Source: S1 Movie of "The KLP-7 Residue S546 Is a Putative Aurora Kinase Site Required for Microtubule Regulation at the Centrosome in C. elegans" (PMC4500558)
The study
The authors examine how KLP-7, a member of a microtubule-depolymerizing kinesin family, and its possible phosphorylation by Aurora kinases affect microtubules and spindles in C. elegans embryos, comparing wild type with a klp-7 deletion mutant and with phospho-site mutant transgenes.

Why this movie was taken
It is the wild-type reference for the female meiotic divisions. A one-cell embryo is filmed inside the uterus of an immobilised worm by spinning disk confocal (60x silicone oil objective). GFP::tubulin (green) reports microtubules; mCherry::histone (red in these frames) reports chromosomes. Single panel; parts of neighbouring cells may be in view. Three focal planes 1 µm apart were taken per time point. The printed clock is min:sec relative to the start of meiosis I anaphase and runs from -05:03 to 24:03 over 117 frames, about 15 s per frame (the methods state 20 s). No scale bar is visible in the frames seen.

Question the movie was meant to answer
Where are microtubules and chromosomes in an unperturbed embryo during the female meiotic divisions, and how do they change over time?

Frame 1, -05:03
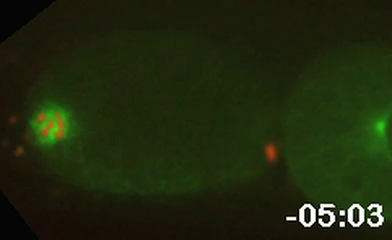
The one-cell *C. elegans* embryo is in meiosis I, about five minutes before anaphase, and is assembling the spindle that will halve its maternal genome. GFP::tubulin is concentrated in a roughly round mass close to the cortex at one end, with several separate mCherry::histone bodies inside it. These are probably bivalents, paired homologues. Tubulin runs in channels between them, but no two focused poles are clear, perhaps because the spindle is tilted.

In other work, oocytes of this species lack centrosomes, so microtubules form around chromosomes and motors sort them into poles. Two divisions then each discard a chromosome set into a polar body. The sperm DNA usually enters at the end opposite the spindle (PMC11288632), but none is identified here: the compact histone body at that end lies at the boundary with the next embryo and is probably that neighbour's polar body. Faint tubulin along the cortex suggests a sparse microtubule network outside the spindle. The adjacent embryo provides a contrast: its bright tubulin focus beside a dark, nucleus-like region is probably a centrosome.

KLP-7 removes tubulin from microtubule ends. This wild-type movie shows where microtubules and chromosomes go when that activity is intact, the baseline for judging the mutants.

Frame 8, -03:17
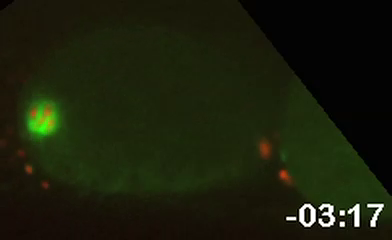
The meiosis I spindle is packing more microtubules around its chromosomes rather than shrinking. Its tubulin changes little until -03:32; by -03:17 its densest part is roughly 40% brighter and fills the channels between the histone bodies, while its outer extent falls by only a few percent. Microtubules are probably being added and bundled alongside the chromosomes. The step coincides with a repositioned field, so refocusing may contribute, but the neighbour's cytoplasm does not brighten with it. The fringe of radiating fibres is weaker at -03:17.

The bivalents stay grouped and have not separated. Rod-like histone bodies and the tubulin channels between them run in the same slanted direction, oblique to the cortex. That arrangement fits a metaphase spindle seen from the side or at a tilt, with each bivalent flanked lengthwise by microtubules, better than a plate seen end-on.

No sperm DNA is visible. At the opposite end a second histone body, next to a tubulin streak at the neighbour's edge, appears at -04:49 and is clear by -03:17. The pair is probably the neighbour's two polar bodies, and the streak perhaps what remains of a meiotic spindle.

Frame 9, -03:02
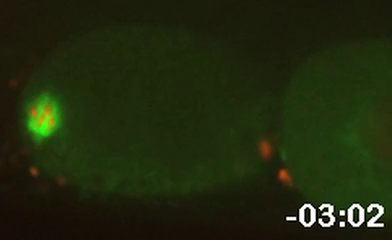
The meiosis I spindle is holding its chromosomes in place rather than moving toward separation: the bivalents keep the same slanted rows, with tubulin still filling the channels between them. The spindle keeps the tubulin density it had reached by -03:17, so that gain was not a one-frame flicker. Short tubulin projections are visible again at the spindle's upper and lower edges, and the mass looks slightly longer, so shortening has not begun. Individual microtubules could be growing and shrinking beneath this stable outline, but that turnover cannot be resolved here.

Microtubule assembly in this embryo is still concentrated around the maternal chromosomes, and no sperm aster is visible. The two compact histone bodies at the boundary with the neighbour keep their places, as polar bodies would. The neighbour, back in view, has a tubulin focus with fibres curving along a region of faint, diffuse histone. That histone signal strengthens the reading of a centrosome beside a nucleus, a centrosome-based arrangement typical of embryos past meiosis.

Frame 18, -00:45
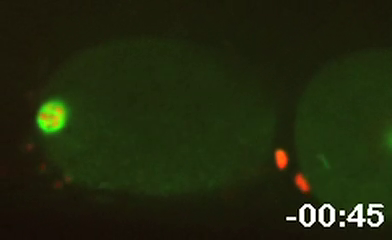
The meiosis I spindle is shortening and turning as the embryo nears anaphase. Its tubulin area falls by nearly a third between -02:30 and -00:45, most of it by -01:30, leaving a small, smooth ball; the neighbour's polar bodies are equally sharp at both ends of this interval, so focus does not explain it. In other work, the anaphase-promoting complex starts this shortening and rotation follows as the spindle goes on shortening (PMC10775986), with dynein turning it. Probably microtubule ends are being lost and the remainder packed closely around the chromosomes; KLP-7's share cannot be judged here.

The tubulin channels record the turn. They run steeply, closer to parallel with the cortex, at -02:30, lose any common direction around -01:30 while the histone bodies look like scattered spots, and by -01:00 point almost straight at the cortex, with the histone in flatter rows. No two sets have clearly separated.

In the neighbour, a bright tubulin spot sits beside the polar bodies from -01:30 to -01:00. At -00:45 it is gone and a short tubulin rod lies deeper in the cytoplasm. The rod is probably that spot, perhaps a meiotic spindle remnant being moved inward, but the move itself was not seen.

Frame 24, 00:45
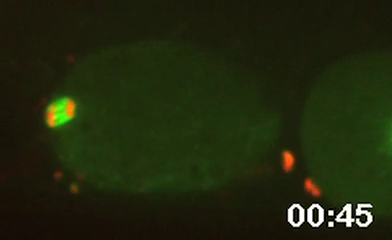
The embryo has entered anaphase I, and its homologous chromosomes are moving apart into two sets. A gap is hinted at -00:30, opens between two groups by -00:15 and is clear at 00:00; by 00:45 the sets are about 40% farther apart than at -00:15. At first one set faces the nearby cortex and the other the cytoplasm, as needed to discard the outer set in a polar body. The axis then begins to tilt, by roughly 15 degrees at 00:45.

Tubulin now lies mainly between the sets in lengthwise bundles, with little beyond their outer faces, and the round spindle becomes slightly elongated. In other work, separase releases the homologues, polar microtubules are lost, and the growing central spindle pushes chromosomes apart (PMC5684144). The same mechanism probably operates here, with disassembly outside the sets and extension between them; KLP-7's part cannot be read directly.

In the neighbour, the tubulin rod appears beside the centrosomal focus within 15 seconds, having crossed about a fifth of an embryo length, and is lost from view after 00:00. If it is one structure, it was probably pulled inward by dynein, possibly as a meiotic spindle remnant.

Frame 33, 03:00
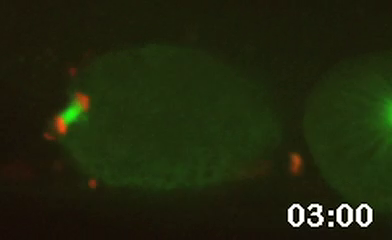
The embryo is driving anaphase I further, and the two homologue sets end a little over one and a half times as far apart, two thirds of the gain coming before about 02:30. Between them, the broad lengthwise tubulin bundles narrow to a single rod and the spindle's total tubulin falls by about 40%, while the sets' outer faces remain almost free of tubulin. Separation that continues as tubulin is lost beyond the sets strengthens the reading that a central spindle pushes the sets outward rather than polar microtubules pulling them. In other work, crosslinkers and motors bundle and slide overlapping microtubules there. Here, loss of peripheral microtubules and closer packing are both probable; KLP-7's share remains unresolved.

The spindle axis tilts by about another 20 degrees, which keeps the inner set near the cortex. The outer set sits at the embryo's edge, placed for disposal, but no completed polar body is evident.

At 03:00 the neighbour shows a bright tubulin aster with radiating fibres, confirming a centrosomal array. It brightens abruptly just as the nearby polar body blurs, so this is mainly a change of focus and does not show centrosome maturation.

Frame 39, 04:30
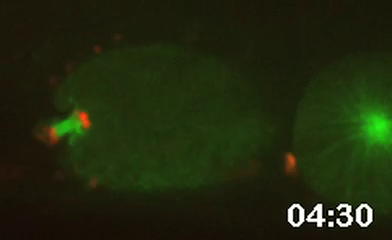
The embryo is beginning to shape the first polar body: its surface now folds inward on both sides of the central spindle, leaving the outer homologue set in a small protrusion and the inner set inside the cytoplasm. The fold is hinted at from about 03:44 and is clear by 04:30. In other work, an actomyosin ring is drawn inward around the central spindle before pinching near its middle. Probably the same occurs here, but actin is unlabelled and the two compartments still look connected.

The homologue sets gain little further distance, so most spindle elongation is over. The axis swings closer to perpendicular to the cortex, placing the inner set deeper. The central spindle's tubulin dims and looks less compact, probably as bundles loosen or lose microtubules, although focus changes contribute.

The neighbour's aster dims and recovers as its polar body sharpens and blurs, so this change is mainly focal, not evidence of maturation.

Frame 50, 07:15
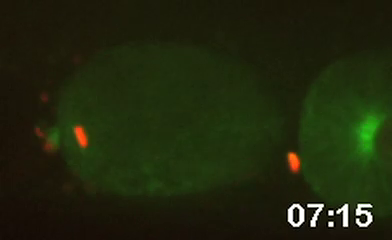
The embryo is ending meiosis I: it is dismantling the central spindle and parting from its first polar body. The tubulin rod thins and fades from 05:00 to 06:46, leaving by 07:15 only a patch beside the outer homologue set. The surface folds flatten by about 06:01, and that set now lies outside a smooth cell edge. Scission is probably complete or close, but no membrane marker confirms it.

The retained set turns along the spindle axis, then becomes a steep, compact bar with almost no tubulin around it, probably as its tether loosens. Sharper focus at 07:15 exaggerates the compaction. A meiosis II spindle is not yet evident; in other work, one assembles around these chromosomes.

The neighbour's aster comes about 15% closer to the nearest cortex between 04:30 and 07:00, as a pole does when a mitotic spindle elongates. It becomes ring-like at 06:17, two foci by 06:46, then a dimmer arc beside a dark, nucleus-like area. It is probably leaving mitosis: in other one-cell embryos, cortical pulling expands and fragments pericentriolar material as phosphatase activity dissolves it (PMC5829501). The final dimming could partly be focal.

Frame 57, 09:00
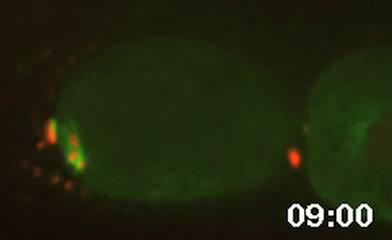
The embryo has begun building its meiosis II spindle around the retained chromosomes. They have almost no microtubules around them at 08:00, but tubulin bundles flank them by 08:30 and extend beyond them by 09:00, forming an elongated array roughly parallel to the cortex. The compact histone bar opens into at least three bodies, probably sister-chromatid pairs being spread by the new microtubules. No nucleus forms between divisions, and no centrosomal aster precedes assembly, so microtubules are probably nucleated and captured near chromatin, then sorted by motors. KLP-7 would limit their growth, but its share cannot be read here.

The first polar body stays outside a smooth cell edge with tubulin still on its inner face, supporting scission. Small histone spots outside this end are probably sperm.

The neighbour's tubulin narrows to an arc hugging a round region of faint, diffuse histone, strengthening the reading of a nucleus re-formed after mitosis. The arc dims and recovers with focus, so its dimming at 09:00 is not clear evidence of disassembly.

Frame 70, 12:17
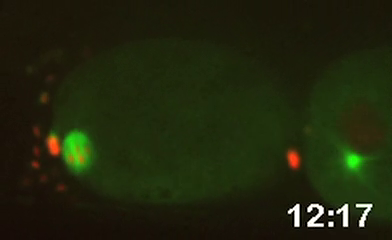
The embryo has completed its meiosis II spindle, lined its chromosomes up across it, and may now be shortening it ahead of anaphase II. The loose array at 09:00 nearly doubles its tubulin by 12:17, filling out around the chromosomes by about 10:32 and becoming a bright, broad oval. Net microtubule assembly and bundling probably dominate. Meanwhile the histone bodies gather from a bent chain into a single row across the middle of the oval by about 11:00, which fits a metaphase plate seen edge-on with the spindle lying along the cortex. The row then loosens into several short, slanted ones, probably as the spindle tilts, but no two sets move apart. In other work, the spindle next shortens and rotates as the anaphase-promoting complex activates, as seen here before anaphase I. KLP-7's share is not separable.

The neighbour is preparing for another mitosis. Its tubulin arc disappears by 10:32, then a focus appears beside the nucleus at 11:17 and becomes a compact, bright aster by 12:17. Its polar body stays sharp, so a global focus change is unlikely; a centrosome is probably recruiting pericentriolar material, although movement into view could contribute. Coming minutes after the last mitotic exit, beside the polar bodies, this is probably the anterior cell, AB, of a two-cell embryo.

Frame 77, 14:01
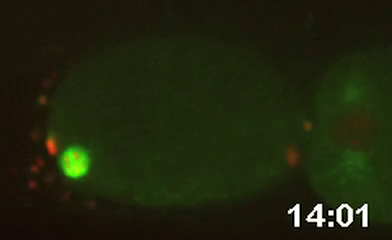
The meiosis II spindle is shortening, which strengthens the reading that anaphase II is near. Its tubulin oval keeps nearly all its length until about 13:17, then loses roughly a fifth of it to become a small, dense, nearly round ball by 14:01. At the same time the whole spindle slides along the cortex away from the first polar body. A focal shift at 13:31 contributes to the abruptness, but rounding and sliding continue while focus looks steady. Microtubule loss at the poles and tighter packing are probably both involved, as before anaphase I; KLP-7 could take part. The sliding suggests that something pulls on the spindle, perhaps cortical dynein, before it rotates. The histone rows become scattered spots, as they did during meiosis I shortening, probably because the axis is turning and the plate is seen from a new angle. No two sets have clearly separated.

In the neighbour, a fainter tubulin patch appears on the opposite side of the nucleus, hinted at 13:02 and clearer by 14:01. It is probably the partner centrosome, giving the nucleus two future spindle poles. The first aster dims as the nearby polar body blurs, so this is not clear evidence of disassembly.

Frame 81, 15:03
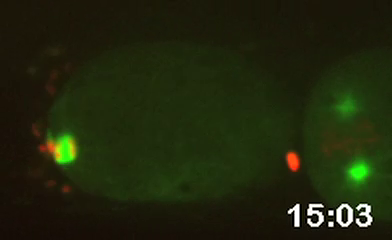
The embryo has entered anaphase II, separating the sister chromatids of its retained maternal chromosomes. At 14:16 the histone spots of the compact spindle already form two groups with a clear gap, one a pair of spots and the other a bar, and by 15:03 they are two sharp sets with dense tubulin between them and little beyond. The spindle turns as they separate: at 14:16 the sets lie along an axis closer to parallel with the cortex, and by 15:03 that axis has swung about 70 degrees and runs into the cortex beside the first polar body, with the spindle drawn back toward it. The turn places the outer set for disposal. In other work, chromosomes likewise begin moving apart while the spindle is still shortening and rotating (PMC10775986). Separase has probably cut the remaining cohesin. The spindle's dimming at 14:46 and recovery are mainly focal, and KLP-7's share is unresolved.

In the neighbour, tubulin foci on both sides of the nucleus brighten at different moments, confirming paired centrosomes at different depths. Diffuse histone becomes patchy, then thread-like between them, so its chromosomes are probably condensing for mitosis; nuclear envelope breakdown cannot be judged.

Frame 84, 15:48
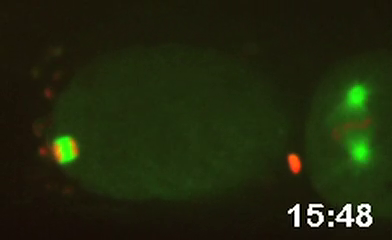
The embryo is continuing anaphase II, holding its sister-chromatid sets on opposite faces of a short, dense central spindle. The two sets sharpen into parallel plates by 15:48, with little tubulin beyond them, but gain almost no distance. Microtubule extension between them is therefore probably only beginning, and the clearer outline is partly focal. The outer set lies at the cortex, but the surface shows no infolding around a second polar body. KLP-7's contribution to the sparse outer tubulin remains unresolved.

The neighbour is converting its paired centrosomes into a mitotic spindle. Both asters are bright by 15:33, and by 15:48 tubulin extends from them toward the chromosomes, whose scattered threads gather into a slanted band. This suggests that the nuclear envelope has become permeable, letting microtubules capture and congress chromosomes. The poles draw about 15% closer, as in other embryos when nuclear support is lost, although spindle tilt could contribute. The upper aster's abrupt brightening is probably largely movement into focus.

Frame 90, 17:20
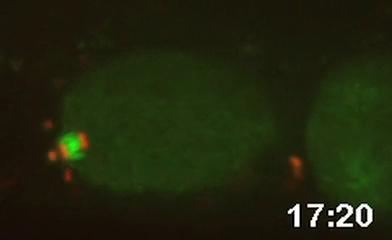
The embryo is moving from separating its sister chromatids in place to elongating the anaphase II spindle. Both plates keep nearly the same spacing until about 16:18. The central spindle then narrows into a rod, and by 17:03 the sets lie roughly a quarter to a third farther apart. The axis tilts as the inner set moves into the cytoplasm, while the outer set stays at the cortex. As in anaphase I, microtubule growth and sliding between the sets probably push them apart, since tubulin remains sparse beyond them. The looser, gapped bundles at 17:20 coincide with a focus shift and do not show disassembly. A second polar body fold is not yet clear.

The neighbour lengthens its mitotic spindle: the poles move about 30% apart between 16:03 and 17:03, with chromosomes still in one faint band at 16:48. Cortical pulling on astral microtubules is likely. Its steady dimming beside a sharp polar body suggests that it drifts out of focus, so anaphase onset cannot be confirmed.

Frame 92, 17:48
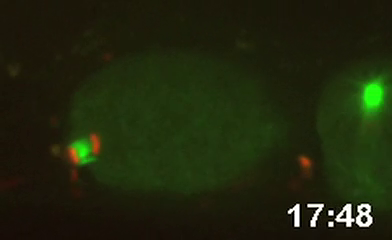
The embryo is still elongating its anaphase II spindle, now more slowly. The sister-chromatid sets gain roughly another tenth of their spacing by 17:48 and sharpen into parallel bars, with tubulin concentrated between them and almost none beyond. The gap in the central array persists as the plates sharpen, leaving a separate strand along one side. Microtubules are probably gathering into distinct bundles, whose sliding or growth pushes the sets apart, so the gap may not be only the focus effect I suggested at 17:20. A dark notch beside the outer set might be early infolding for the second polar body, but it is not yet convincing.

The neighbour's upper spindle pole returns at 17:35 and is very bright, with radiating fibres, by 17:48, confirming that its earlier dimming was mainly loss of focus rather than disassembly. Faint histone just inside that pole and a slight kink in the cell edge between the poles would fit anaphase and early furrowing, but neither is clear enough to confirm.

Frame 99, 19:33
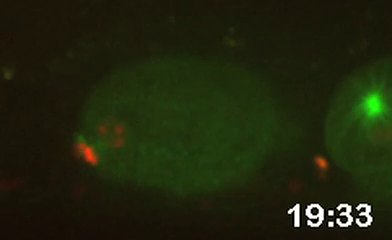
The embryo is ending anaphase II: it dismantles the central spindle and releases the sister-chromatid set it will keep. Tubulin between the sets stays dense until 18:33, then falls sharply by 19:03, leaving only a weak patch mostly beside the outer set. Sharp chromosomes argue against focus alone, so microtubule loss is probable; KLP-7's share is unresolved. The sets end about 30% farther apart. The inner plate opens into at least four dimmer bodies deeper in the cytoplasm, probably individual chromatids loosening before a maternal pronucleus forms, though a plate turning face-on would look similar. The outer set lies in a dense bar along the cortex, positioned for the second polar body. From 19:03 the bar has a dimmer end with tubulin beside it, probably the first polar body lying against the set. Scission is not evident.

The neighbour's histone band beside its spindle pole by 18:03, and the inward fold between poles that deepens through 18:33, now confirm anaphase and furrowing. The near daughter rounds up while its histone becomes broader and fainter, probably starting to decondense; completed cytokinesis is not shown.

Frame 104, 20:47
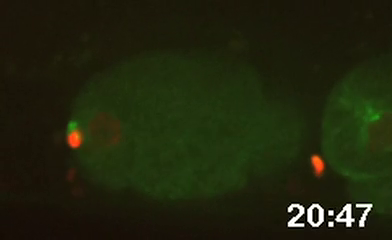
The embryo is leaving meiosis and probably packaging its retained chromatids into a maternal pronucleus. Their separate histone spots gain a faint ring-like haze by 19:48, and by 20:32 they give way to a round, evenly faint area with a slight rim that persists at 20:47. Tubulin begins to look slightly lower inside it. Chromatin is probably decondensing inside a new nuclear envelope. A focus shift at 20:32 exaggerates the abruptness, and no envelope marker confirms it. No spindle re-forms around this area, consistent with meiotic exit, and no sperm aster is visible.

The bar at the cortex resolves into two histone bodies, hinted at 19:48 and clear at 20:04: one carries a tubulin cap, while the other has a weak tubulin streak pointing inward. These are probably the first polar body and the second set with its central-spindle remnant. Only the capped body is clear after refocusing; second scission remains unproven.

The neighbour's aster becomes ragged beside a broader, diffuse nucleus, fitting mitotic exit and centrosome dispersal, though much of its sudden dimming is probably focal.

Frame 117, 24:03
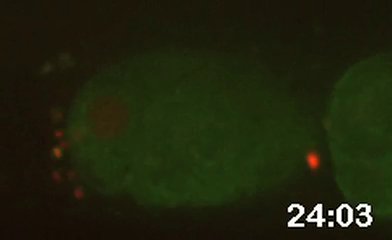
The embryo has left meiosis and is expanding its maternal pronucleus. The faint histone ring becomes a round, evenly filled area about a tenth wider by 24:03. Tubulin becomes clearly lower inside it, and this tubulin-poor space widens by nearly a fifth between similar focal views at 22:31 and 24:03, so some growth is probably real, although its full size is blurred by focus. A sealed nuclear envelope that excludes tubulin while importing proteins and letting chromatin decondense would give this picture. No spindle re-forms, and no sperm pronucleus or aster is evident, so pronuclear migration has not been shown.

The polar body keeps its tubulin cap through 23:33, and the cap grows brighter rather than fading, so this is a stable microtubule remnant outside the cell, perhaps still gaining tubulin; focus could add to the rise. Its apparent loss at 24:03 is focal, as at 22:31. Completion of the second scission remains unproven.

The neighbour's tubulin focus flattens along its nucleus by 21:47 and is gone at 23:03 beside a sharp polar body, strengthening centrosome dispersal after mitosis, although rotation could contribute. Its nucleus looks lobed, perhaps from incompletely merged chromatin. Its disappearance at 24:03 is probably focal.

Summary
The embryo halves its maternal genome twice, using spindles with no visible centrosomal asters. At -05:03, tubulin surrounds a cluster of bivalents near the cortex, and it becomes denser from about -03:17. Between -02:30 and -00:45 the spindle loses nearly a third of its area and turns to point at the cortex. Homologues form two groups by -00:15. Tubulin lies between the sets and narrows to a rod by 03:00, so a central spindle probably pushes them apart. The first polar body forms between about 04:30 and 07:15. At 08:00 the retained chromosomes have almost no tubulin around them. A meiosis II spindle assembles from 08:30, aligns its chromosomes by about 11:00 and shortens by 14:01. Sister chromatids form two groups by 14:16, while the spindle is still turning, and it elongates mainly from 16:18 to 17:48. Its tubulin falls sharply by 19:03. The retained chromatids then probably form the maternal pronucleus, which grows modestly by 24:03. The neighbour meanwhile goes through centrosome-based mitosis, with paired asters, anaphase and furrowing.

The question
Mostly yes for the spindle and chromosomes, partly for the rest. Before each anaphase, microtubules surround the chromosomes near the cortex (-05:03, 12:17), then the spindle shortens (-00:45, 14:01) and turns. During each anaphase they concentrate between the separating sets, with little beyond (00:45, 15:03, 17:20), and afterwards they are largely lost (07:15, 19:33). One set goes outward and one stays, ending as a probable pronucleus (24:03). The movie does not prove completion of the second polar body, locate the sperm DNA or resolve individual microtubule ends. Focus shifts blur some onset times. As a wild-type reference, it cannot by itself show what KLP-7 does. In the paper's klp-7 deletion movie, cortical tubulin stands about 1.5 to 3 times above the cell interior until late meiosis II, against 1.1 to 1.3 times here, although display scaling may differ.

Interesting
1. The first polar body keeps a tubulin cap until 23:33, long after its link to the embryo fades, and the cap brightens over the last three minutes it is in focus. Stabilised midbody microtubules, or weak depolymerization inside the polar body, could explain this. I am fairly sure of persistence, not cause. Photobleaching the cap would test turnover; membrane and midbody markers would place it.

2. Retained chromosomes are nearly bare at 08:00, yet flanked by bundles at 08:30. Microtubule assembly may switch on quickly near chromatin, perhaps through changing kinase activity. I am moderately sure, since focus and the three-plane stack limit timing. Imaging full volumes with a plus-end marker, with and without acute Aurora B inhibition, would test this.

3. In the neighbour, a tubulin spot beside the polar bodies vanishes at -00:45 as a rod appears in the cytoplasm; 15 seconds later a rod lies beside the centrosome, about a fifth of an embryo length away. It could be a meiotic remnant carried by dynein. Confidence is low to moderate, because the move itself falls between frames. Photoconverting tubulin in the remnant and tracking it, with and without dynein depletion, would decide.

